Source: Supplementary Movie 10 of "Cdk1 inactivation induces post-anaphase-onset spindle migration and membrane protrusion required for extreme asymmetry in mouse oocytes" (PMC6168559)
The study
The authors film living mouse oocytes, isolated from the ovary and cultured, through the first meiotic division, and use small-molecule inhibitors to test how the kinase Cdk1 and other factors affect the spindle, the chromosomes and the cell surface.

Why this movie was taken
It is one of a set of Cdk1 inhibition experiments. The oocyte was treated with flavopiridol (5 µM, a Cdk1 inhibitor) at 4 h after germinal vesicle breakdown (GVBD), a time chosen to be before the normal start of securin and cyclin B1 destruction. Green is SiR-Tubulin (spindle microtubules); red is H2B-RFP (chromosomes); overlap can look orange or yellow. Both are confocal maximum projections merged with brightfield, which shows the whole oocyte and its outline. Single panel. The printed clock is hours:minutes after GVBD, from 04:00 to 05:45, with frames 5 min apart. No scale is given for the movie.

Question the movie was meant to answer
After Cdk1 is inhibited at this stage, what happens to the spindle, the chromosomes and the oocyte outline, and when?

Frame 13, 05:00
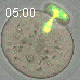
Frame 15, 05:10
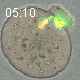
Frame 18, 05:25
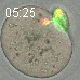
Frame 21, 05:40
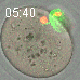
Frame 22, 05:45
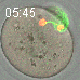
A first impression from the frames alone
Cap contents swap flanks almost every frame, suggesting sustained rotation or oscillation sampled too slowly. Seen: the cap's H2B-RFP lies toward the right flank at 05:05, low at 05:10, high at 05:15, low at 05:20, high at 05:25, central at 05:30, near the oocyte at 05:35, high at 05:40 and low at 05:45. The oocyte-side chromatin moves far less. The tubulin-rich zone moves too: part of the cap is tubulin-poor at 05:05 (left) and 05:15 (right), but not in the same place. Known: low Cdk1 activity permits RhoA-driven cortical contractility, and small cytoplasts with excess contractility can oscillate. Inference: the cap may have an unstable contractile cortex that passes its contents back and forth, or may spin on its tether. With 5-min sampling, a near 10-min alternation could be a faster motion that is aliased. The background does not mention this, and the notes use rolling without considering aliasing.

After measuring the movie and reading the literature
Polar-body contents repeatedly change sides in one oocyte
In one mouse oocyte treated with a Cdk1 inhibitor, the chromosomes trapped in the small bud switched side in 5 of 8 five-minute steps while those left in the egg moved little; this reversal was seen in 1 of 6 movies viewed, and its cause and rhythm are untested.

What cannot be tested comes first: there is no z data, fast sampling, actin or myosin probe, or inhibitor added after furrowing, so cause and rhythm stay open. The repeated reversal is seen in 1 of 6 movies and in 0 of 4 other flavopiridol movies.

After flavopiridol at 4 h, this oocyte pushes its spindle into a cap and furrows over unseparated chromosomes. By 05:05 a chromatin mass lies in the cap, joined by a thin chromatin-tubulin thread to a second mass in the oocyte. The first reader said the cap mass then changes side almost every frame. It switches by more than 5 px in 5 of 8 steps, with 10-14 px jumps, roughly 10-14 µm. Oocyte chromatin moves 0.3-2.6 px after one 4.7 px step. Successive steps nearly reverse, and net displacement is 10% of path. Drift and repeated frames are excluded.

High positions lie outward and low ones overlap the oocyte, so part of the motion is in depth. By eye the brightfield cap keeps a lens shape without alternate swelling. Tubulin follows chromatin only loosely (r = 0.48), and cap red signal varies about 2.3-fold. I favour contents swept inside the bud and hinged at the tether, at even odds; rigid spin remains possible. Granules in the oocyte decorrelate fastest in this movie, even before the cap forms, so some turning of the whole cell is not excluded.

No period follows: random order gives as many turns (p = 0.45). Aliasing is a fair warning, since mouse embryos show cortical waves of 80-150 s, but it is not shown here.

A drug effect is not supported. In the one DMSO control, Movie 13, polar-body chromatin sweeps about 19 px in 15 min while oocyte chromatin stays still; it is one-way and the movie soon ends. Movie 11 shows slow shifts and lobes that gain and lose chromatin. Movies 9, 12 and 19 show slow drift or reorientation.

The paper describes protrusion and trapping; Fig. 2f stops at 05:00, and Supp. Fig. 8 plots no motion. Ten searches found no report of reversing polar-body contents. Cdk1-gated cortical contraction is known in starfish. This is a real but single-cell behaviour. Deciding test: 10-20 s 3D imaging with a membrane marker, vehicle against inhibitor, and acute myosin inhibition after closure.

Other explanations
1. Rigid spin of the whole cap on its tether (about 30%). For: the tilted chord and hinge fit an orbit; axial spin of a round lens would leave the outline unchanged. Against: tubulin and chromatin coupled only at r = 0.48.
2. Whole-oocyte turning or rocking (about 10%). For: fine granule correlation is lowest in this movie (lag-1 r 0.27-0.30, against 0.41-0.68 in the others), coarse also lowest (0.63-0.64 against 0.75-0.92), and the cap slowly rolls out of focus. Against: coarse correlation falls smoothly (0.64, 0.50, 0.43 at lags 1, 2, 3) with no even/odd recurrence; the low values are already present in frames 1-11, before the reversals.
3. Alternate inflation of contractile lobes (about 10%). Against: no alternate swelling seen by eye. Cap outline was not segmented, and cycles under 5 min would be missed.
4. Z-projection or focus selecting different chromatin (about 7%). For: cap red signal varies about 2.3-fold, depth overlap. Against: mostly one compact mass joined to the same thread; 10 px in-plane jumps.
5. Drift, splice, repeated frames or channel offset (under 3%). Against; stable oocyte chromatin and even clock.

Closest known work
Nearest opened: PMC6168559 (source). Same cell; reports trapping, not content motion. Its DMSO Movie 13 shows a one-way polar-body chromatin sweep without reversal. Left as new: only the repeated reversal, in 1 cell.
PMC8982894 (opened at passages): mouse zygote/embryo cortical contraction waves, period about 150 to 80 s. Supports possible aliasing; differs in stage and in being surface waves, not transport in a polar body.
PMC5636809 (opened at passages): starfish oocyte surface contraction waves gated by cdk1 through RhoA/ROCK/myosin, single wave of about 7 min; polar-body protrusion independent of it.
PMC8065111 (opened for two words only): cites Sedzinski 2011 on polar contractility and furrow position; that paper itself was not read.
Abstract openings only: PMC8448345 (RhoA/Cdc42 and MII spindle rotation in mouse), PMC6803361 and PMC7394549 (rotational and chiral cortical flow in C. elegans).
Ten searches of titles and abstracts returned no report of reversing polar-body contents in mouse; this does not exclude one in full text or in closed papers.

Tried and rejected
Drift and repeated frames: rejected. Regular 10-min alternation: not supported by the turn test. Whole-oocyte flip each frame: no even/odd recurrence in granule correlation, but smaller turning is not excluded. Tight tubulin-chromatin coupling: only r = 0.48. A general flavopiridol effect: 0 of 4 other movies. Failed or missing: automatic oocyte diameter in four of five other movies (implausible 16.7-68 px), so their scales are not calibrated and steps in px are only roughly comparable; automatic tracking of Movies 11 and 12 fragmented, judged by eye; Movie 12 viewed in 16 of 22 frames; cap outline not segmented. Movie 20 and untreated polar bodies after closure not opened (limit of five). My first draft miscounted the searches as nine; it was ten.

